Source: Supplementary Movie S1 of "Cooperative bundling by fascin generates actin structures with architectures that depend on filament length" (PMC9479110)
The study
The authors work with purified proteins, not cells. They prepare populations of short or long actin filaments, add human fascin, which can bind two filaments at once, and use TIRF microscopy to test how filament length affects bundling.

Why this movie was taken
It is a representative reaction with long filaments. Chicken muscle actin (2 µM monomers) was polymerized without the formin used to make short filaments, labelled with FITC-phalloidin (marks filamentous actin), diluted, and filmed after addition of 1400 nM fascin. Left panel, "Original Movie": the fluorescence images, in grey. Right panel, "Detected Crosslinking": automated detection on the same field, magenta for single filaments and yellow for stretches called bundled because their brightness passes a threshold set by two overlapping filaments. One frame every 10 s, spanning 800 s, played at 5 frames per second. Each field is 80 x 80 µm; no clock or scale bar is printed.

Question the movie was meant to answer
After fascin is added, whether, when and where do long actin filaments become bundled, and how does their arrangement change over time?

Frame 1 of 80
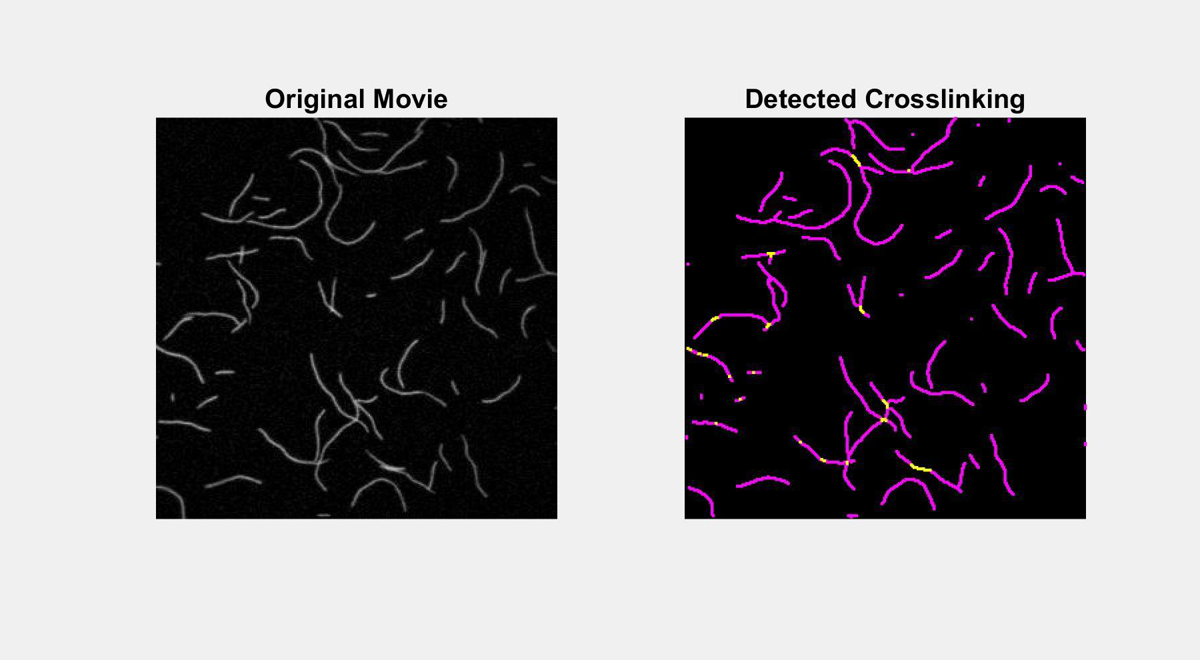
This is a two-protein system: pre-formed actin filaments and fascin, a small crosslinker that can grip two filaments at once. In cells, fascin packs parallel filaments into the tight, stiff bundles that support filopodia. A bundle needs two filaments to meet, turn into alignment and then be held by many fascins along their shared length. Long filaments offer more binding sites, but they diffuse and rotate slowly and bend thermally, so the experiment asks whether and where they can still zip together. Phalloidin both marks and stabilizes the filaments, so later changes should mostly reflect rearrangement rather than growth.

At this first time point the population is still largely single filaments. They lie scattered in many orientations with uniform, dim FITC-phalloidin signal, mostly several micrometres long, some gently curved over 20 µm or more, alongside a few short fragments. The detector calls bundling in only a few places, mainly where filaments cross or touch at an angle, which doubles brightness without proving that fascin links them. Isolated calls along lone filaments are probably brightness fluctuations. One stretch of about 4 µm among the lower filaments is a better candidate for side-by-side overlap. The meeting points in the small clusters are probably where bundling could begin.

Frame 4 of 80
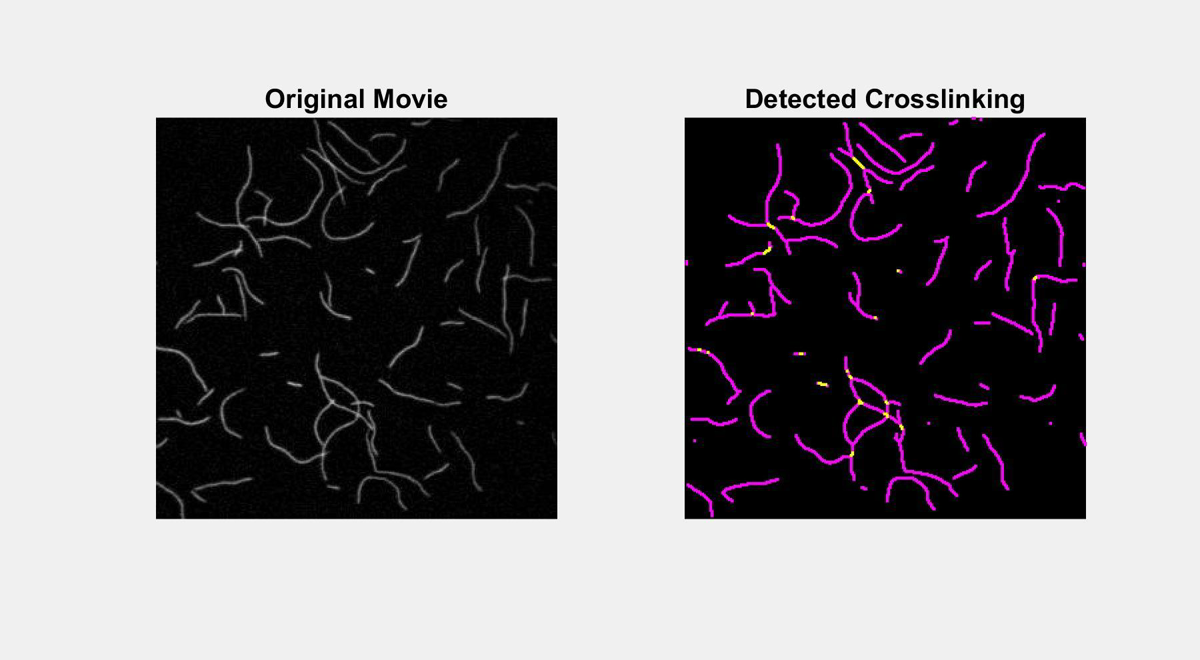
The filaments are still in the encounter phase: over about 30 s they diffuse, swivel and bend into new contacts, but have not zipped into long bundles. In the lower central cluster, filaments that mostly crossed at angles now meet at several points and enclose two small loops. On the upper left, neighbouring filaments have come together into a branched group. Most bundled calls are short spots at these junctions, where simple overlap would look the same as a few fascin links.

The contact between the long filaments near the top is a better candidate for real attachment, because its 2–3 µm overlap lasts throughout the interval while the filaments around it shift. Probably a few fascins hold it, but it has not clearly lengthened. The 4 µm stretch I favoured earlier among the lower filaments has separated, so it was at most a transient or weakly linked overlap. Long filaments probably find partners easily here, while turning and bending into alignment is slower.

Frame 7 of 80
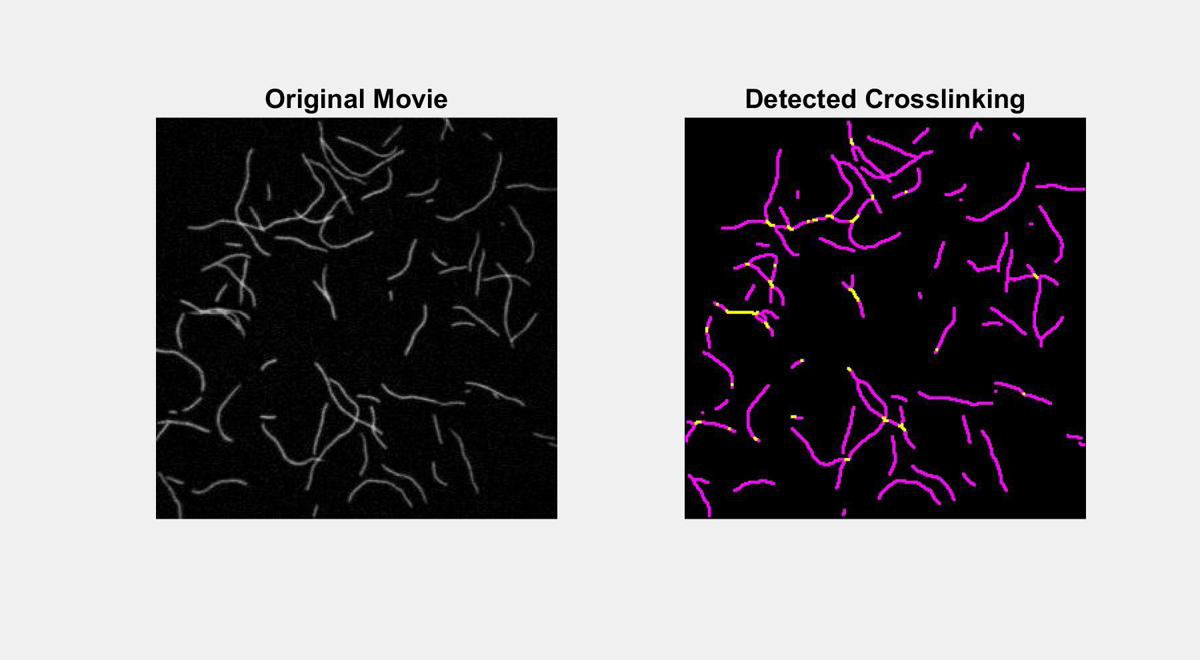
The filaments are now testing their contacts: some junctions hold as pivots while others let go, as expected if only a few fascins, which bind and unbind, bridge each crossing. In the lower central cluster, two junctions persist over these 30 s. One arm of the lower loop frees its upper end but stays joined at its base, while the two filaments of the upper loop swing closer together into a narrow lens. That is probably how zippering starts, with pinned ends bringing the filaments toward alignment, but they have not yet merged.

The branched upper-left group keeps its junction and reaches the neighbouring hooked filament, making a connected chain. Below it, filaments gather, and a bright overlap of about 6 µm appears at the latest time point; a similar nearby stretch lasted only one frame, so this one must persist to count as a bundle. The top overlap I favoured earlier has come apart, so it was not a stable attachment.

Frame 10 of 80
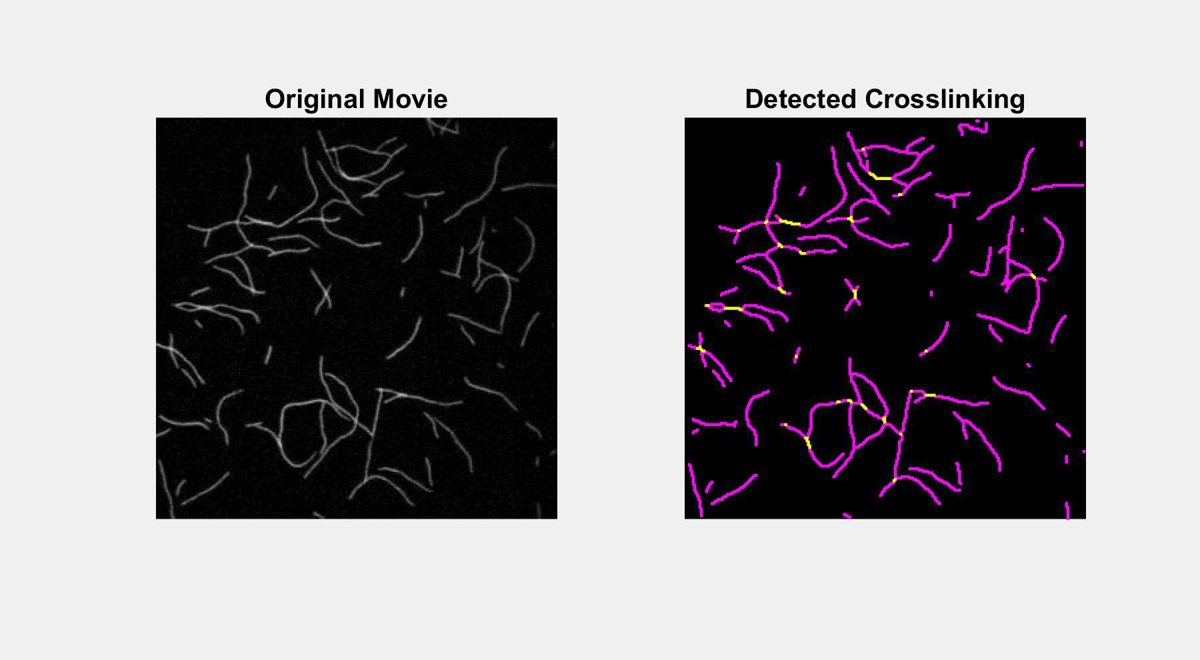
The filaments are moving from isolated contacts toward a loose connected network, but side-by-side zippering remains short and local. In the lower central cluster, the lens keeps its pinned ends without closing; a roughly 4 µm overlap along one side shrinks back to spots within 10 s. The cluster grows by gaining partners instead: a filament on its left closes a large loop, and two shorter filaments on its right line up end to end in the latest frame, bridging the lens group, the long filament above and the curved one below. Probably bending and conflicting attachments hold these filaments apart, though some contacts may be simple crossings.

The roughly 6 µm left overlap persists only in part, shrinking and then recovering to about 4 µm with its ends splayed, as expected for a reversible fascin link. Beside the upper-left junction, a 3–4 µm overlap lasts throughout, while the connection to the hooked filament releases and filaments below join instead. Near the top, a new overlap lengthens over two frames, the best zippering candidate so far.

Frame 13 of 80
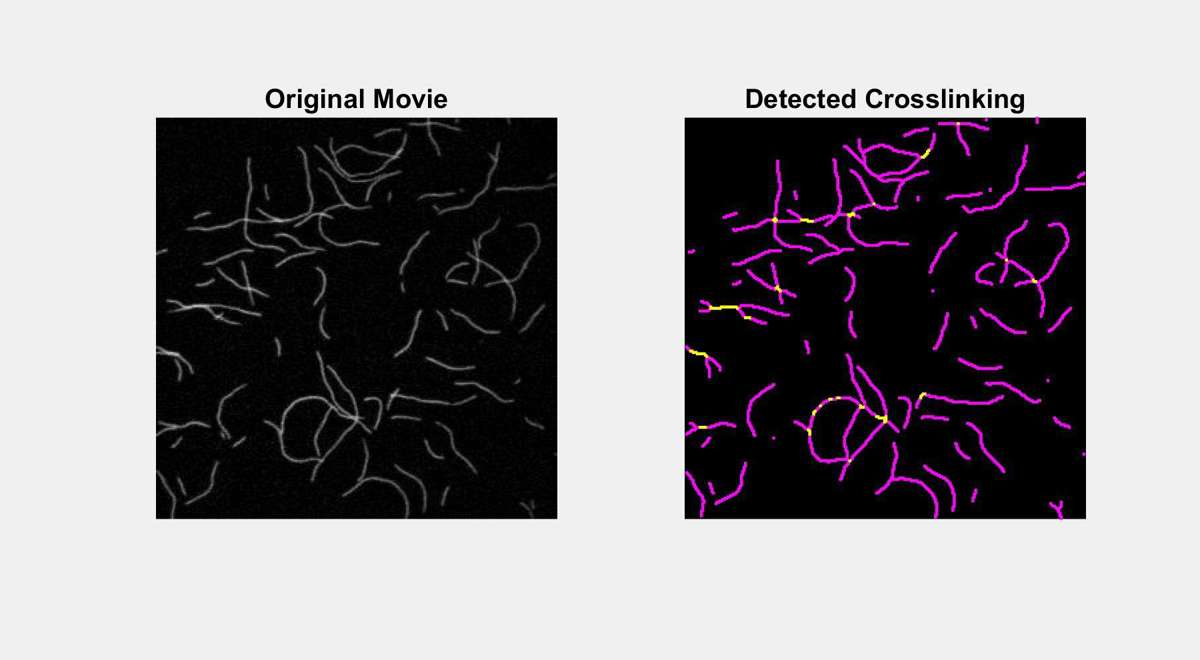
The filaments still bind and release faster than most overlaps can zip shut. In the lower central cluster, the lens loses its upper pin and opens into a V, while its lower vertex holds. The overlap along its left arm grows to roughly 7 µm over two frames, then falls back to short stretches. The neighbouring loop closes against an inner filament, but the two shorter filaments that had lined up on the right separate again within 10 s, so their end-to-end contact was weak or chance. Probably too few fascins hold these contacts against thermal bending and pull from other attachments. Filaments are also still arriving near the surface: visible filament length is about 30% greater than at the start, which gives each one more partners to meet.

The top overlap I called the best zippering candidate was not one: it vanishes, although its filaments still meet at their ends. The left overlap is more convincing, shrinking and then recovering to about 6 µm. At the left edge, a crossing becomes a Y with a shared stem of a few micrometres that lasts three frames, as expected for zippering. The upper-left chain reconnects to the hooked filament.

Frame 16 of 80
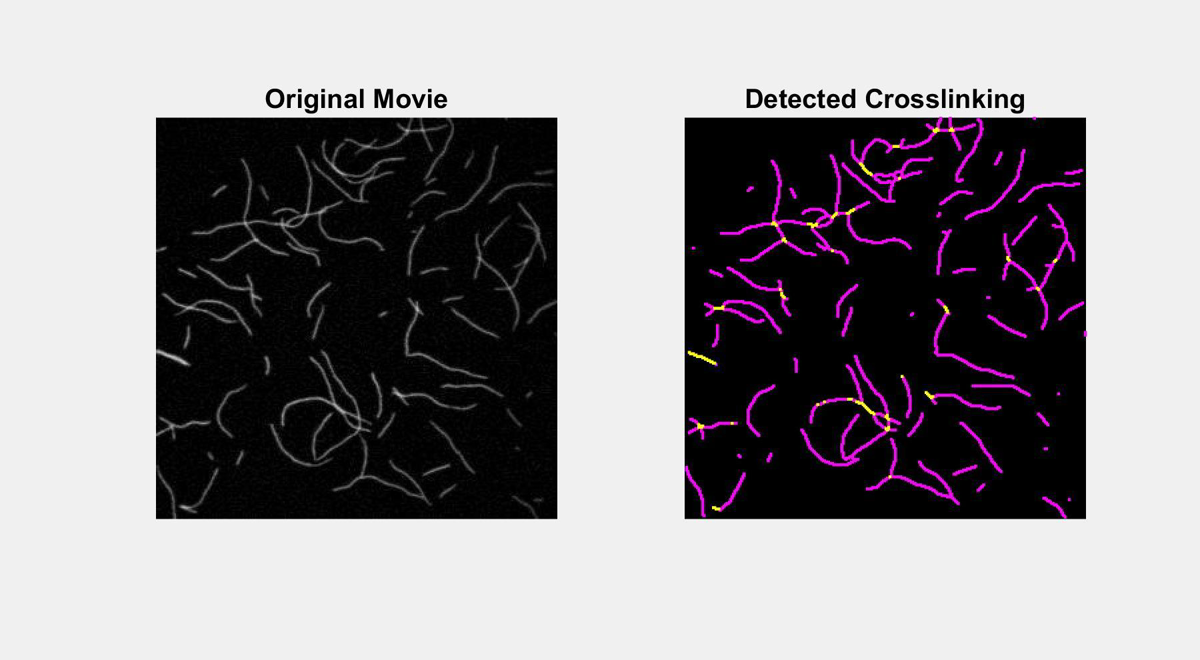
One contact finally goes all the way: the Y at the left edge zips shut. Its two arms close onto the shared stem within about 20 s, leaving a straight rod roughly 6 µm long that is bright along its whole visible length. Probably each fascin that binds near the fork brings the next stretch within reach, and the paired filaments become stiffer. The pair seems to have few competing attachments, which would let its arms turn.

Contacts in the networks are slower. In the lower central cluster, the loop and V filaments regain an overlap of about 5 µm between their junctions, while the loop's left side opens. The upper-left chain gains a second lasting junction. Near the centre right, two filaments meet end to end and stay at an angle, linked but not aligned.

The left overlap I called more convincing has unzipped to a fork with only about 2 µm shared.

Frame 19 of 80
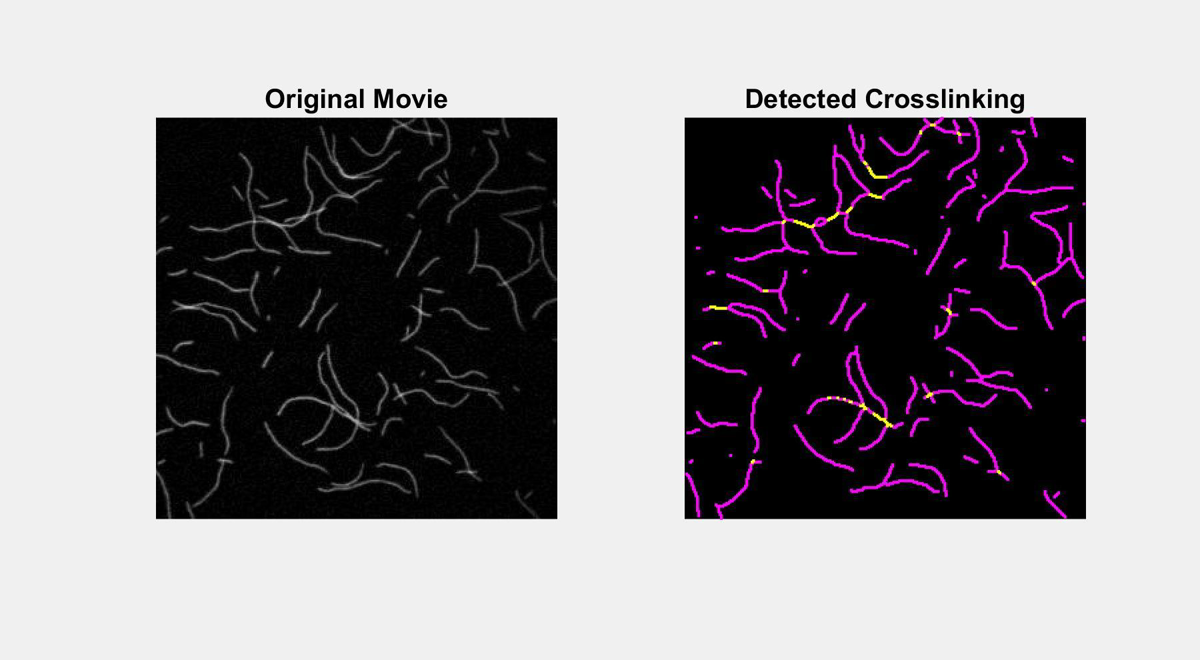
Zippering now takes hold inside the upper networks, where the shared stretches outlast single encounters. In the upper-left chain, the gaps between junctions fill within about 20 s until almost 15 µm is called bundled. A small eye then opens in the middle, but both sides stay joined, so many fascins probably hold it. Neighbouring junctions probably help by keeping the filaments close until they align. This chain also reaches the group near the top, where a curved overlap grows from about 3 to 6 µm and stays, showing that filaments can pair while bent.

In the lower central cluster, the loop–V overlap holds at roughly 6–7 µm, the V's free ends touch again, and the loop's lower filament lets go.

The left-edge rod I said had gone all the way lasts 20 s more, then is replaced by a dimmer filament and a short neighbour; it has come apart or left the field. The centre-right end-to-end pair also separates, so that link was weak.

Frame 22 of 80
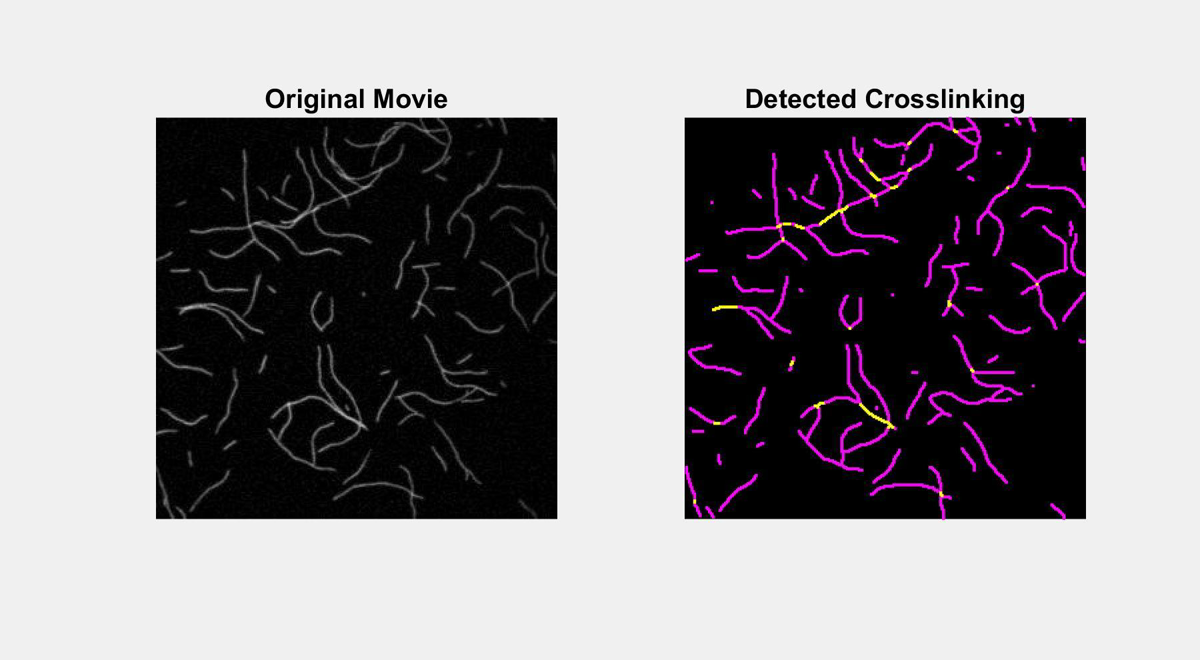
Fascin-linked stretches are now surviving partial opening, which separates them from the earlier contacts that simply fell apart. In the upper-left chain, the small eye closes within 10 s, a gap then reappears further along, and both flanking stretches stay joined. By the end, the chain and the top group share a straighter backbone. Probably tension between linked filaments and added stiffness from pairing straighten it, although only parts are bright enough to be called bundled.

In the lower central cluster, the loop–V overlap splits in the middle and recloses to about 7–8 µm while its ends hold, so rebinding is probably fast where fascin still keeps the filaments close. The V's free ends separate, and the lower filament returns to close loops.

The left overlap rezips to about 7 µm, then shortens to 5 µm, and its fork catches a third filament. The curved overlap near the top, which I said stays, shrinks to roughly 2–3 µm, so its bent pairing was less secure.

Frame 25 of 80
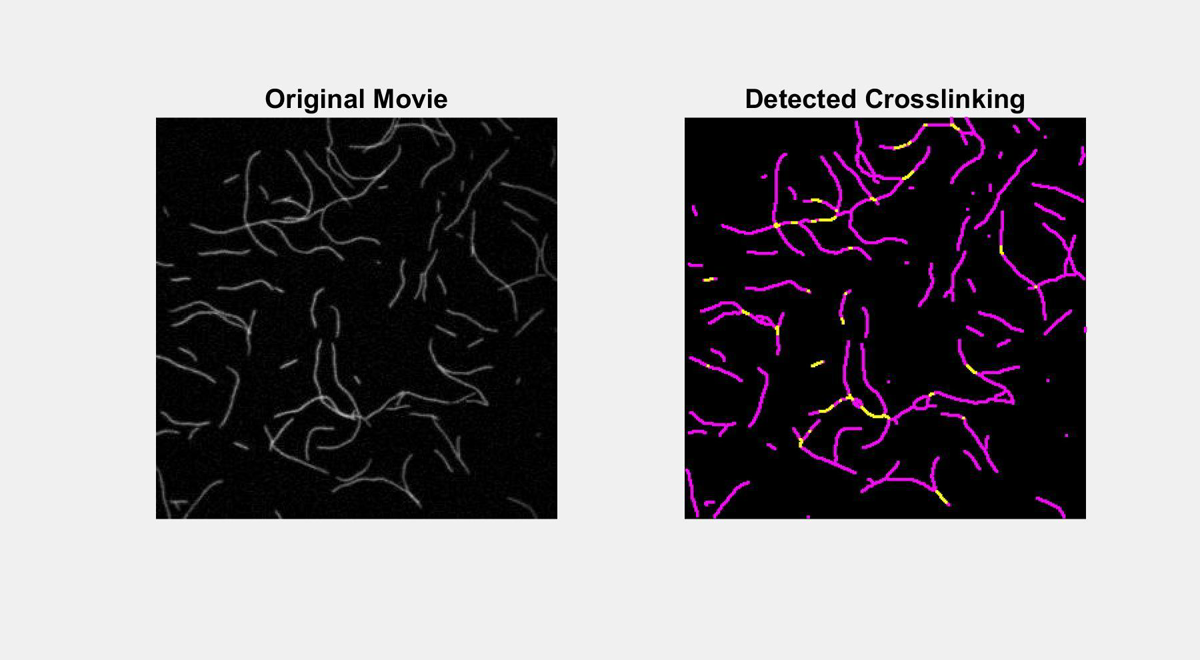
The networks are now joining, while zipped stretches inside them open in the middle and heal. In the lower central cluster, the loop–V overlap lengthens within 10 s to over 10 µm, running past the V's vertex and along the loop's upper arm. A long filament on the right attaches at that vertex and stays, linking the cluster to the centre-right group. The overlap then opens into a small eye while both flanks remain paired; probably a few fascins release under bending or pull, and those still bound keep the filaments within reach.

The upper-left chain supports this: its eye reopens for about 20 s, then closes, leaving a straighter, nearly continuous paired stretch of roughly 12 µm.

Pairs with fewer neighbours remain less secure. The left overlap unzips from its outer end as its far ends become pinned, so contact shifts along the filaments. The curved overlap near the top lets go, but a 2–3 µm one at centre right persists.

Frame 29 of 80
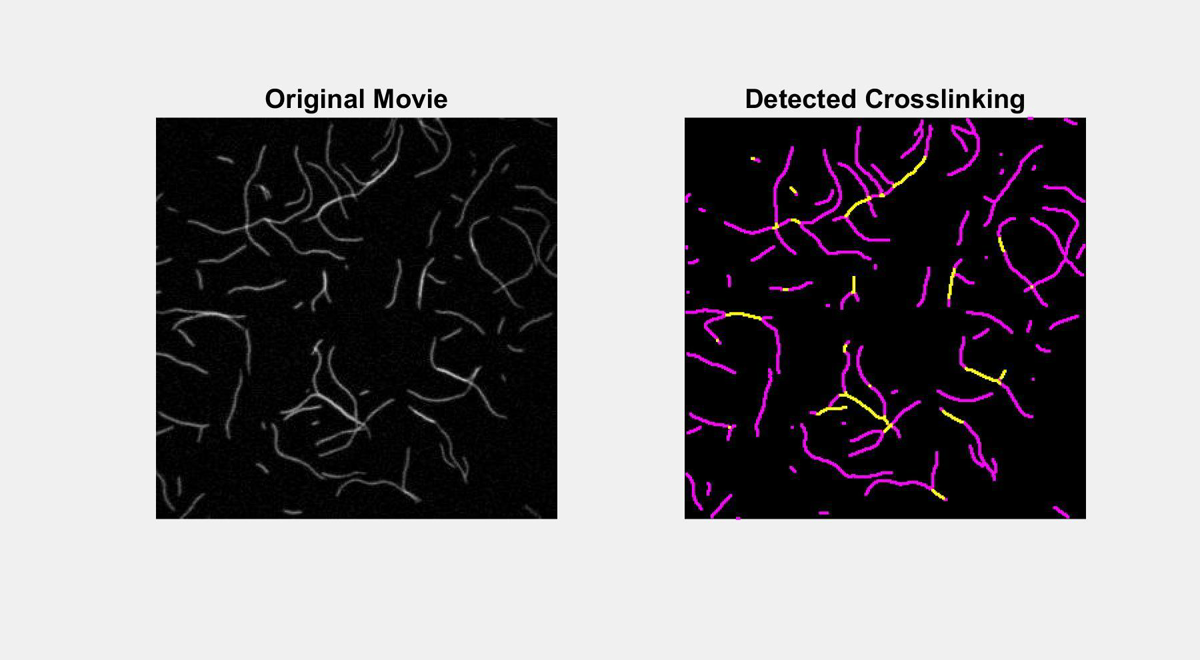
Zippering now advances steadily at several forks, as expected if each fascin bound near a fork brings the next stretch within reach. The bundled share of visible filament length, below about 9% in almost every earlier frame, rises to about 12%. The centre-right overlap lengthens from about 2 to 7 µm over the 40 s. Above it, two short filaments meet as a fork and zip into a separate upright pair of about 7 µm; below it, a 4–5 µm pair appears at the tip of a long filament. Along the curved backbone near the top, one overlap grows from 2–3 to about 9 µm, nearly reaching a second stretch that forms below it. Two short central filaments touch at their tips, hold as an inverted V, then close into a Y, while the left overlap rezips from about 3 to 7 µm.

In the lower central cluster, the eye closes within 10 s and the pair stays straight for 30 s over roughly 10 µm, the most stable bundle so far.

Network links remain weaker. The long filament I said attaches and stays lets go after about 20 s, separating the cluster from the centre-right group. The upper-left paired stretch also opens and loses its link to the top backbone, so its earlier healing was not permanent.

